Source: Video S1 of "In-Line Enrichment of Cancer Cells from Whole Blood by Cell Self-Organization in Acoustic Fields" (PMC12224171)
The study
The authors drive nearly undiluted human whole blood through a glass-silicon microchannel (375 µm wide, 150 µm high) in a standing sound wave made by a piezoelectric transducer, and test how cells arrange themselves and whether spiked cells can be sorted by outlet.

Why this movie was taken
It shows the outlet trifurcation, where the main channel (left) divides into one centre and two side branches. Flow is left to right. Greyscale fluorescence; the bright signal should be K-562 leukaemia cells stained with CellTracker Green CMFDA, mixed with blood (90% blood, 10% cell suspension). Red blood cells are not stained. Moving cells can appear as streaks because of the exposure time. Dashed white lines mark the channel walls. Labels in the first frame give 100 µl/min in the main channel and 50 µl/min in the centre outlet; it is not stated whether the flow changes later, and sound is presumed on. The printed clock runs from 0 to about 9541 ms, about 32 ms per frame if evenly spaced. Scale bar 200 µm.

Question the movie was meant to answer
Where across the channel do the labelled cells travel, and through which outlets do they leave?

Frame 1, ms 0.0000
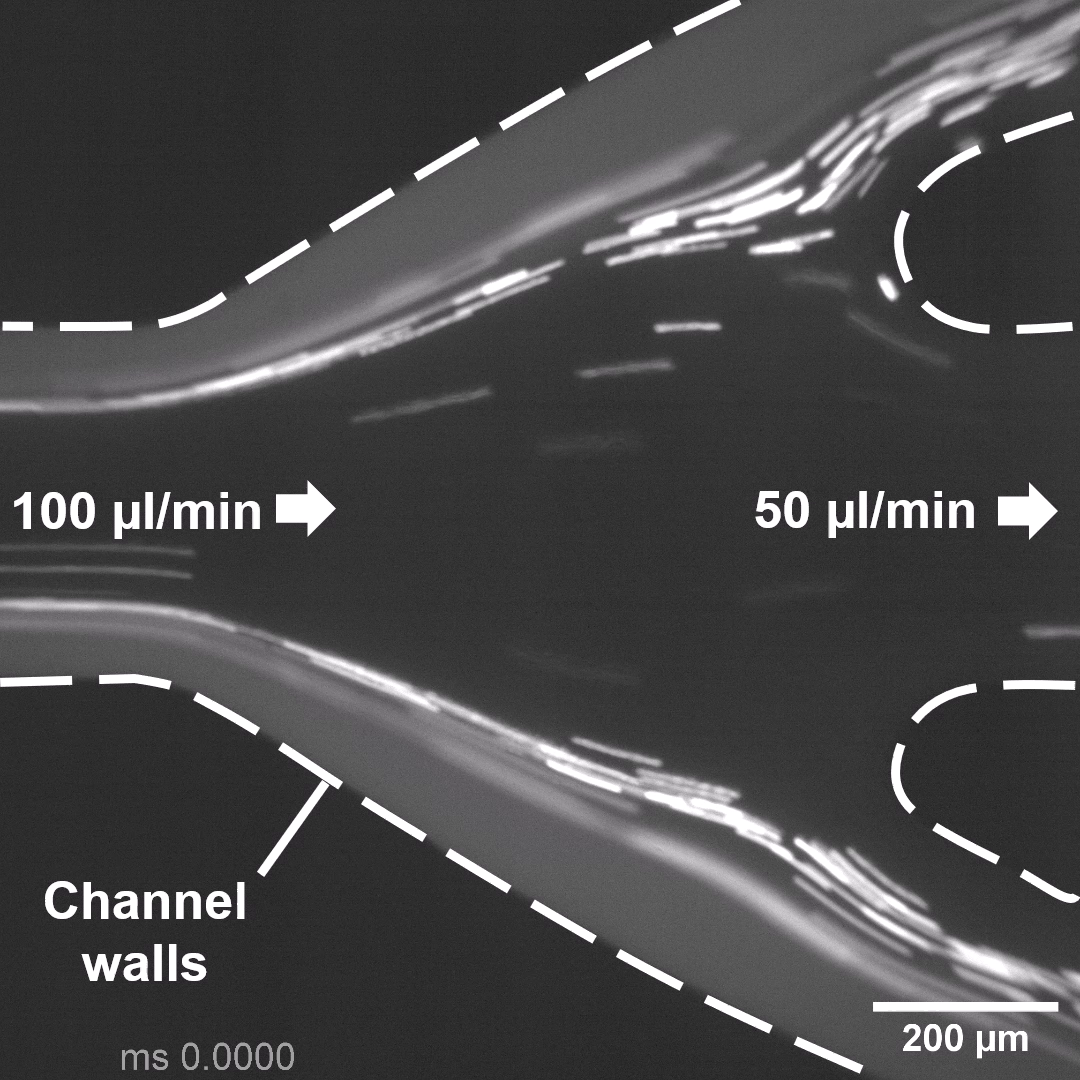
This system is near-whole blood in a standing sound wave, with plasma, abundant red cells and a few spiked K-562 leukaemia cells. Sound pushes cells denser and stiffer than their surroundings toward a pressure node, probably at mid-channel. White cells are larger but less dense than red cells, and in dilute buffer the two move alike (PMC5719459). In whole blood the surroundings change: in the paper's companion movie, a K-562 cell first moved inward with the blood, then reversed once red cells had packed and stopped at the core edge. Packed red cells therefore probably push these cells outward, while plasma sends them inward.

The blood is already separated on entry. The dark central band, just over half the channel width, is probably the unstained red-cell core, where haemoglobin absorbs light; the evenly glowing layers along both walls are probably cell-poor plasma. CMFDA-labelled K-562 cells travel in two narrow lanes at these boundaries, roughly 80–85 µm from each wall, where the two opposing forces would meet. Both lanes follow the diverging flow into the side branches, their cells spreading out as they slow.

Sorting is incomplete: a few dimmer cells, perhaps veiled by red cells, travel inside the core, and at least one is in the centre outlet. The blurred outer bands could be out-of-focus cells or reflections. One frame without a sound-off control cannot prove the cause.

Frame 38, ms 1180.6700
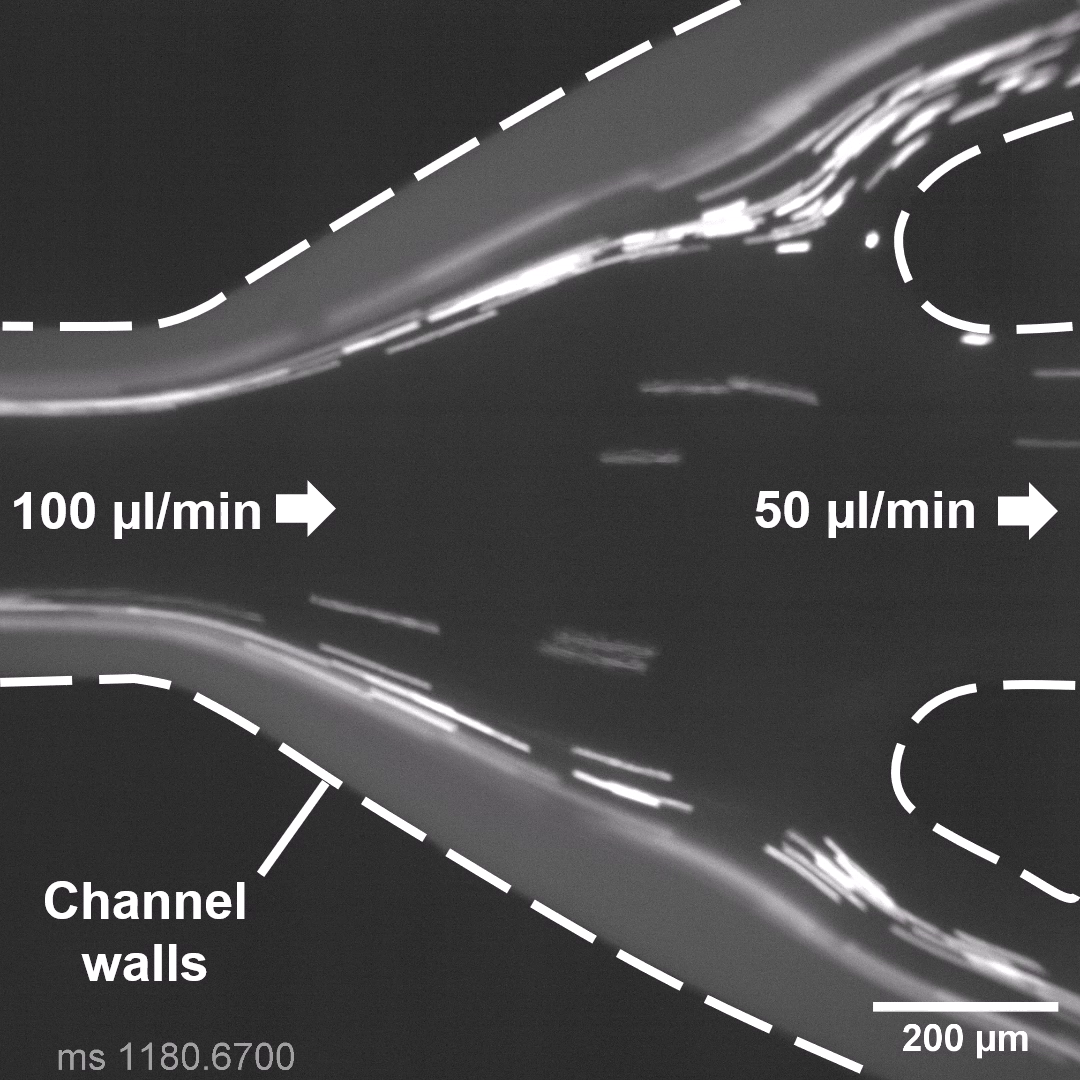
The separation is holding as a steady state. At this flow rate cells should cross the field in roughly a tenth of a second, so these K-562 cells have been replaced many times, yet each new group takes the same two boundary lanes into the side branches. The lower lane is sparser now, but its density rose and fell throughout, so this is probably uneven arrival, not drift.

Leakage into the centre outlet also recurs. Dim cells keep passing through the core, and their mottled streaks support the idea that red cells veil them. A second route lies at the dividers, where the flow splits: cells on a lane's inner fringe slow almost to a stop at the tip, showing as dots or short dashes. This was commonest at the upper tip, but the lower one leaked too; about 510 ms into the movie a bright cell slid around it into the centre outlet by the next exposure. One bright cell now lies along the upper divider's centre-outlet side. Such cells probably ride close to the dividing streamline, where small sideways displacements, perhaps red-cell collisions, could decide their outlet.

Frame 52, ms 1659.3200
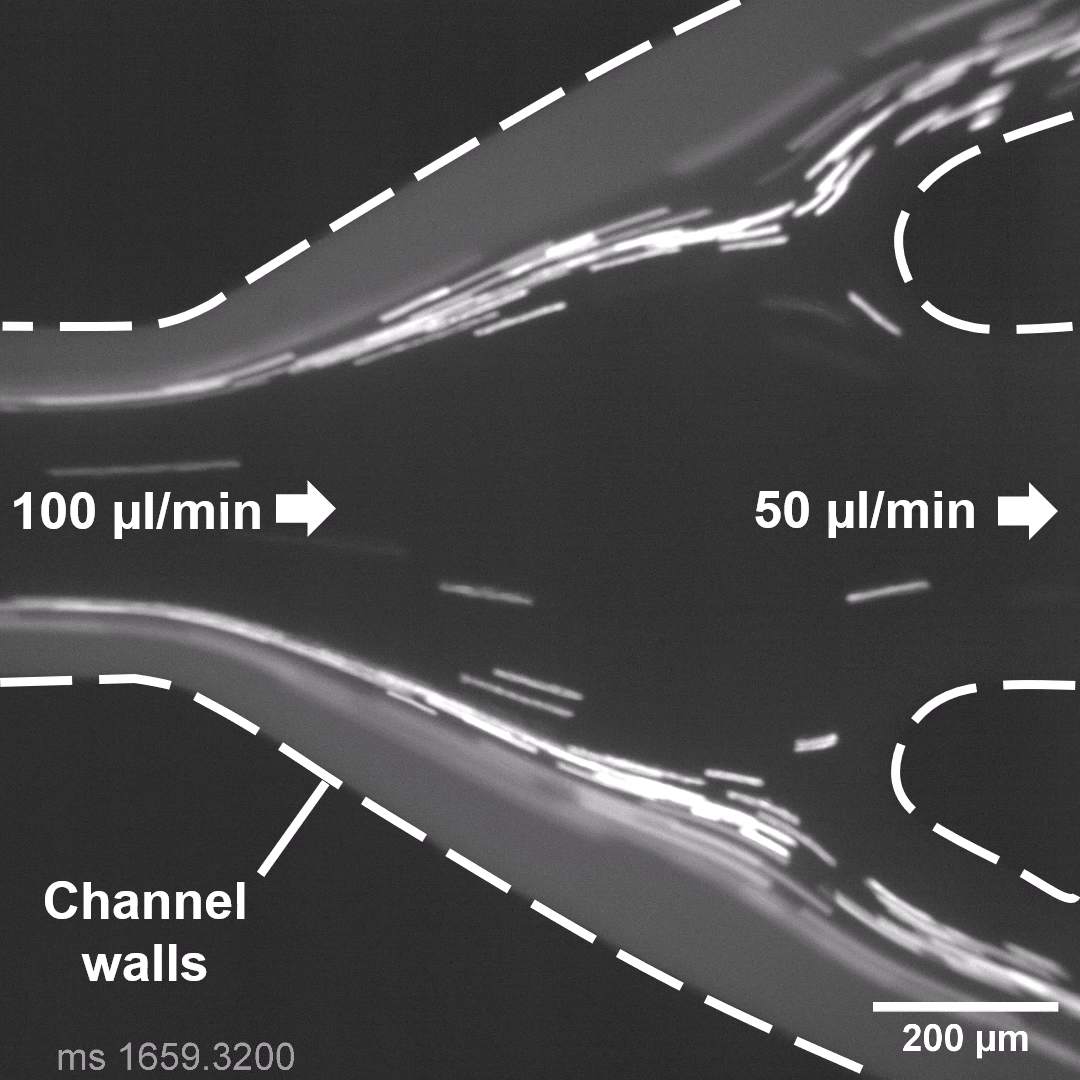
The sorting pattern is holding, and the lower lane's recovery supports uneven arrival: K-562 cells fill it again along the same plasma–core boundary, so the acoustic focusing itself probably never weakened. Most labelled cells still leave by the two side branches.

The leak continues beside both dividers. Just inside the upper divider, a bright cell is heading into the centre outlet, while short, bright streaks upstream of the lower divider tilt inward. Streaks near the divider are about a fifth as long as one in the main-channel core, so cells approaching the split have slowed sharply. Those on the core side of the dividing streamline are carried inward as the core narrows into the centre outlet.

Cells in the core vary from faint and mottled to crisp and bright. Probably they travel at different depths, with the bright ones near the viewed surface and covered by fewer red cells. That would mean exclusion from the core is incomplete, and that deep cells are undercounted.

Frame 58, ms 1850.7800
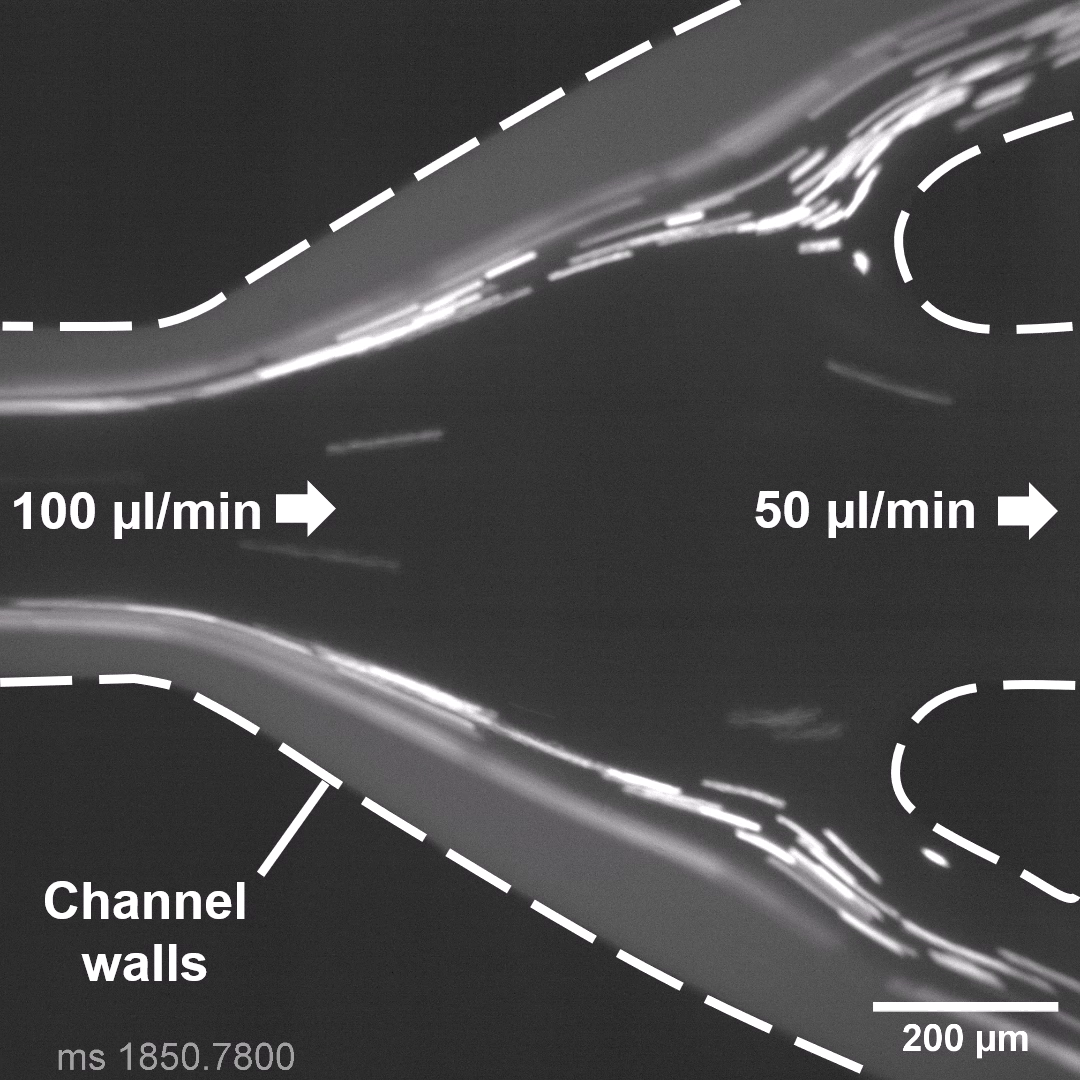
Sorting still holds, and this interval shows how a K-562 cell's outlet is decided at a divider tip. There the flow splits and nearly stalls, so a cell lingers before following either branch. At the upper tip, one cell caught as a dot slid into the centre outlet by the next exposure, and cells at the lower tip did likewise. About 60 ms later, what appears to be a single cell took the opposite route there: it crept around the tip, sped up, and now lies along the wall inside the lower side branch. These opposite fates support the dividing-streamline idea. Another cell is paused at the upper tip, its outlet undecided.

This leak comes in small bursts, probably when the boundary lane widens locally. Core cells move outward as the channel widens, then inward toward the centre outlet, so their tilts mainly reflect flow, not acoustic migration. The mottled streaks above the lower divider fit cells veiled by red cells.

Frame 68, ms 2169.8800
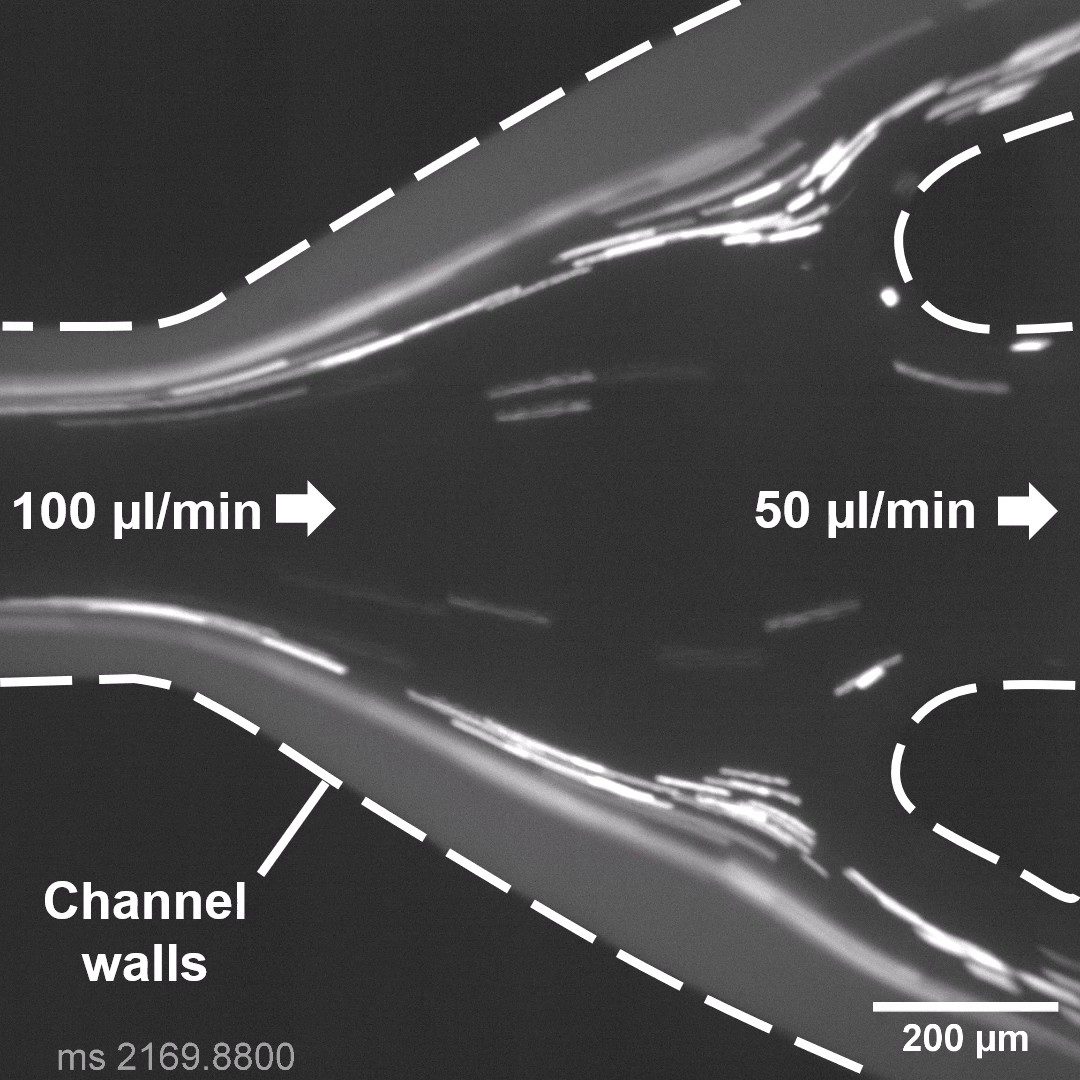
The sorting pattern is unchanged, with most K-562 cells still leaving by the side branches, but the upper divider released a small train of cells into the centre outlet. The cell last seen paused at its tip appears to have gone there within about 60 ms. Later, up to three bright cells queued along the tip, each creeping core-ward; one still rounds it, and another lies along its centre-outlet side. Such cells probably share nearly the same streamline, just inside the dividing one.

Near the lower divider, a bright cell that crossed the core edge at roughly a third of the speed of other core cells is now heading inward, overlapped by a longer, dimmer streak. Slow and bright together fit a cell close to the viewed surface, where wall drag is strong and few red cells cover it; the faster, dimmer one probably travels deeper. This supports the depth explanation, and means streak length reflects depth as well as slowing at the split.

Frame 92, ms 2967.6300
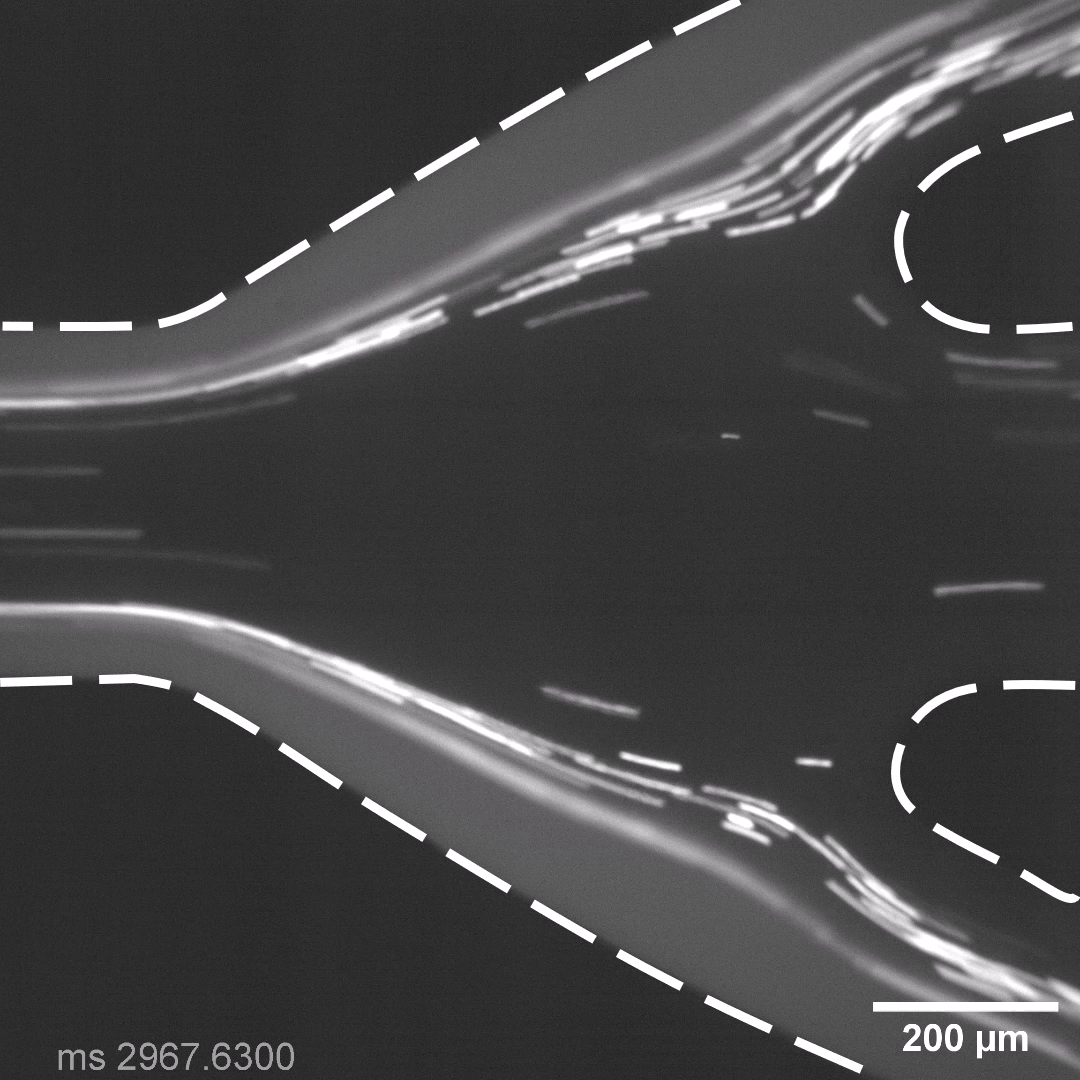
The sorting holds steady, with both boundary lanes delivering most K-562 cells to the side branches, while the centre-outlet leak comes and goes. Upper-tip cells rounded core-ward repeatedly, and one is doing so now; another lay along that divider's side-branch face, so opposite fates occur at both dividers. A slow, bright cell now approaches the lower tip, undecided.

In each side branch, a dark layer separates the lane from the divider, and faint, mottled cells sometimes travel there beside the lower divider. Probably the outer red-cell core is peeled into the side branches too. The dividing streamline would then lie inside the core, giving boundary cells some margin, but the side outlets would collect red cells along with K-562 cells.

Flow seems unchanged: core cells leave streaks roughly half as long, or less, in the centre outlet as in the similarly wide main channel, roughly matching the labelled 50-of-100 split, though depth also affects speed.

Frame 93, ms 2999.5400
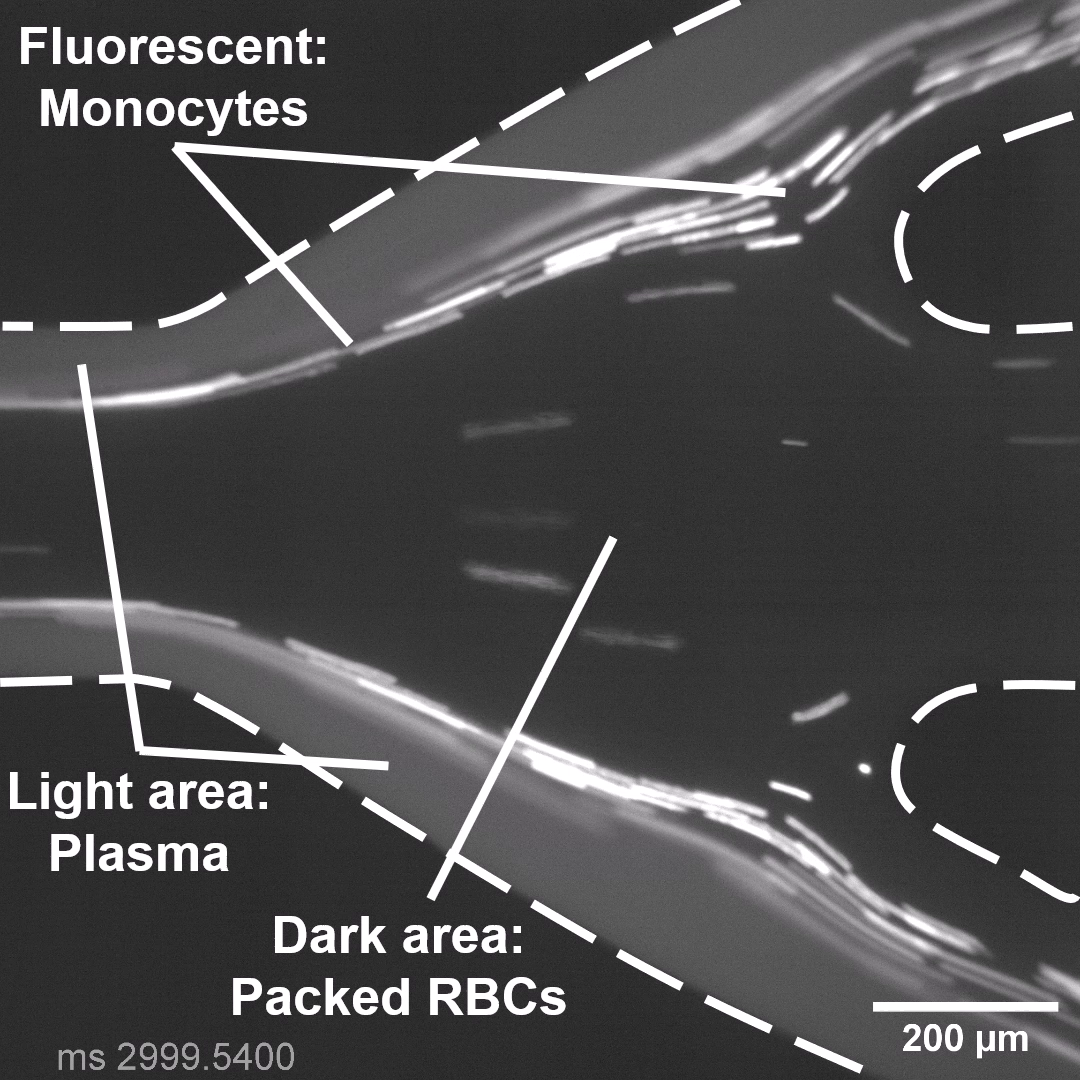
The sorting holds, and the authors' labels now confirm two earlier inferences: the bright wall layers are plasma and the dark centre is packed red cells. They call the fluorescent cells "monocytes", whereas the background expects K-562, a myeloid leukaemia line. This may be loose wording or a different cell type, and fluorescence cannot settle it, so K-562 remains provisional. Whichever they are, most labelled cells still ride the plasma–core boundaries into the side branches.

The slow, bright cell approaching the lower divider appears to have advanced about 55 µm and now shows as a dot at the tip, so it has almost stalled with its outlet undecided. Just inside it, a mottled cell slants inward toward the centre outlet, and another rounds the upper tip core-ward. In mid-core, what is probably one small, bright cell moved about 70 µm, leaving a streak roughly a quarter the length of its faster, mottled neighbours' streaks. That again fits a slow layer near the viewed surface.

